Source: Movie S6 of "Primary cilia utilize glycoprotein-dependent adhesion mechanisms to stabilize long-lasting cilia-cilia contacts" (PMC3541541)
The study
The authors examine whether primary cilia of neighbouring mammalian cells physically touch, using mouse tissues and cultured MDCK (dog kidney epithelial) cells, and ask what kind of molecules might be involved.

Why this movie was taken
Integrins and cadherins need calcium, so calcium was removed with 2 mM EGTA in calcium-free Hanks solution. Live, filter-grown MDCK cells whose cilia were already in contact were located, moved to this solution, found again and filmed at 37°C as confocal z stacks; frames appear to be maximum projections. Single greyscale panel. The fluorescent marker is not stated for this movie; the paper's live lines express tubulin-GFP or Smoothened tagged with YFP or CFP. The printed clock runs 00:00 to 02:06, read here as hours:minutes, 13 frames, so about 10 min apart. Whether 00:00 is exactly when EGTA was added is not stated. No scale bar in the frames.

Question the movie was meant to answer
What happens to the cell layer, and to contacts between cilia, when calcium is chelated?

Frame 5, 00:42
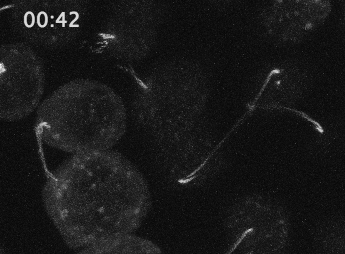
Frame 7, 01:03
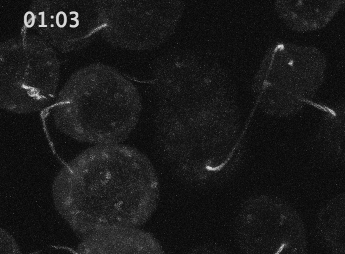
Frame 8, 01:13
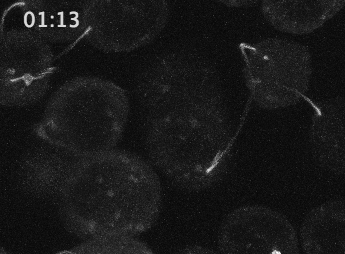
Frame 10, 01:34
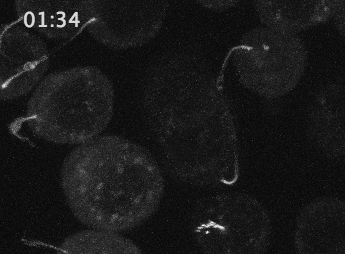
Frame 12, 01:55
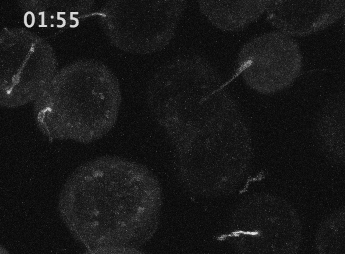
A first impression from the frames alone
The bridge's spot keeps a near-constant distance from the upper base and may mark the upper cilium's tip. Seen: the third cilium meets the bridge close to its upper end at 00:21-00:31, then at a spot further down at 00:42-00:52. The spot stays at roughly the same path length from the upper base at 01:03, 01:34 and 01:45, after the third cilium has gone. After the split, the upper cilium's projected length at 01:55-02:06 is close to that same distance. The bridge above the spot is thicker, and below it thinner. Inference: the spot may be the upper cilium's tip stuck to the lower cilium's shaft, and the third cilium may have slid along until it caught there. That would make the tip a preferred docking site. Alternatives: material left by the third cilium, or a fixed swelling on one shaft.

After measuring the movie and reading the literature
Joined cilia share a bright spot, perhaps tips
On one bridge between the cilia of two rounding kidney cells, a bright spot stays at a steady place for an hour and may be a stuck cilium tip, but the images cannot show whose tip it is.

The decisive test, whose cilium ends at the spot, cannot be run here: the movie is a one-colour projection. The nearest test available does not favour the upper cilium. The spot's distance from the lower base is as steady (CV 9%) as from the upper base (CV 10%).

The observation itself holds for this one bridge. As calcium-starved MDCK cells round up, a bright spot sits on the bridge in 7 of 7 frames from 00:42 to 01:45, 42-56 pixels from the upper base, well above the shaft. The thick-thin difference is mostly the taper each cilium shows away from its base.

The case for a tip comes from the sequence. In frames 2-4 the upper 58-64 pixels of bridge are about twice as bright as the next stretch, as two parallel cilia would be; frame 1 gives 47. In frame 5 that brightness has gone and the spot is there. After the split, the upper cilium ends at about 66 pixels in frame 12 and 50 in frame 13, where it carries a distal swelling, though with a tail beyond. A tip node at 0.55 is my best reading.

The third cilium crosses near the upper base in frames 2-4 with an end beyond the bridge, and ends at the spot in frames 5-6. It may have slid, or only crossed in projection and then docked. It leaves a stub in frames 7-8, so residue is a serious rival.

Other movies help little. S3, without EGTA, has one three-cilium node, and its third cilium has a bright end before contact. Two spots 58 pixels apart at frame 56 later become one, but the approach is not steady, and zippering fits as well as sliding. The S3 spot is not at a constant distance from its left base. Overlapping cilia in S5 show no bright node. S7 and S8 are unsuitable.

The paper shows this field in Fig 4A, with an arrowhead on the third contact, and proposes tip-to-shaft contact followed by zippering (Figs 3B, 6). Docking of tips is therefore the authors' own model. What is left is narrow: one spot followed through rounding, outlasting the third cilium, with upper-bridge brightness lost as it appears. Sliding, tip preference and mechanism are untested.

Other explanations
1. Residue of the third cilium (about 0.25). For: spot appears when its end reaches that place (crossing 17 to 48 px); stub in frames 7-8. Against: lost upper brightness and the frame 13 swelling need another account. May coexist with a tip.
2. Fixed swelling on one shaft (about 0.2). For: steady from both bases; tail beyond the frame 13 swelling; SEM swelling at a point contact (Fig 3D). Against: no such peak before frame 5.
3. Lower cilium's tip on the upper shaft. Not separable from the main reading (CV 9% v 10%).
4. Third cilium not attached in frames 2-4, then docked directly at the spot. For: one plane of projection, free end beyond the bridge. Cannot be excluded; removes the need for sliding.
5. Noise, saturation or crossing alone: unlikely; 7 of 7 frames, two of them (10-11) without a visible third cilium at the bridge.
6. Active tip docking: untested.

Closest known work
Nearest opened: PMC3541541 (source). Same tip-to-shaft contact and bright contact point; left as new: one spot followed for an hour through rounding, staying after the third cilium left, with upper-bridge brightness lost as it appeared.
PMC3541542 (opened; commentary): same contact and zippering; nothing on a spot.
PMC13732483 (opened by keyword): stereotyped interciliary contacts in C. elegans; no tip node in the passages returned.
PMC7759384 (not opened): N-glycans in Chlamydomonas flagellar adhesion.
PMC3679542 (not opened): adhesion-coupled flagellar surface motility in Chlamydomonas.
Chlamydomonas 'tipping' is a lead from memory; the searches did not return it.

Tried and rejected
- Constancy as proof of the upper tip: rejected (CV 10% v 9% from the lower base).
- Thick/thin as overlap: mostly taper.
- S3 as a smooth approach of third contact to node: my by-eye gaps of 61, 37, 27 px were rechecked with peak detection. Frame 56 has two separate spots 58 px apart; frame 58 a branch peak 27 px away; frame 59, 28; frame 61, 14; frame 62, 27. Frame 57 already looks close. Later frames show one node. So the third contact and node come together, but not steadily, and zippering with its tip at the node fits as well as sliding.
- S3 spot distance from the left base after the third leaves varies: 69, 81, 85, 54 px.
- Left bridge as a clean control: it has bright points too.
- S7, S8 unusable for this. First profile script failed, rerun.

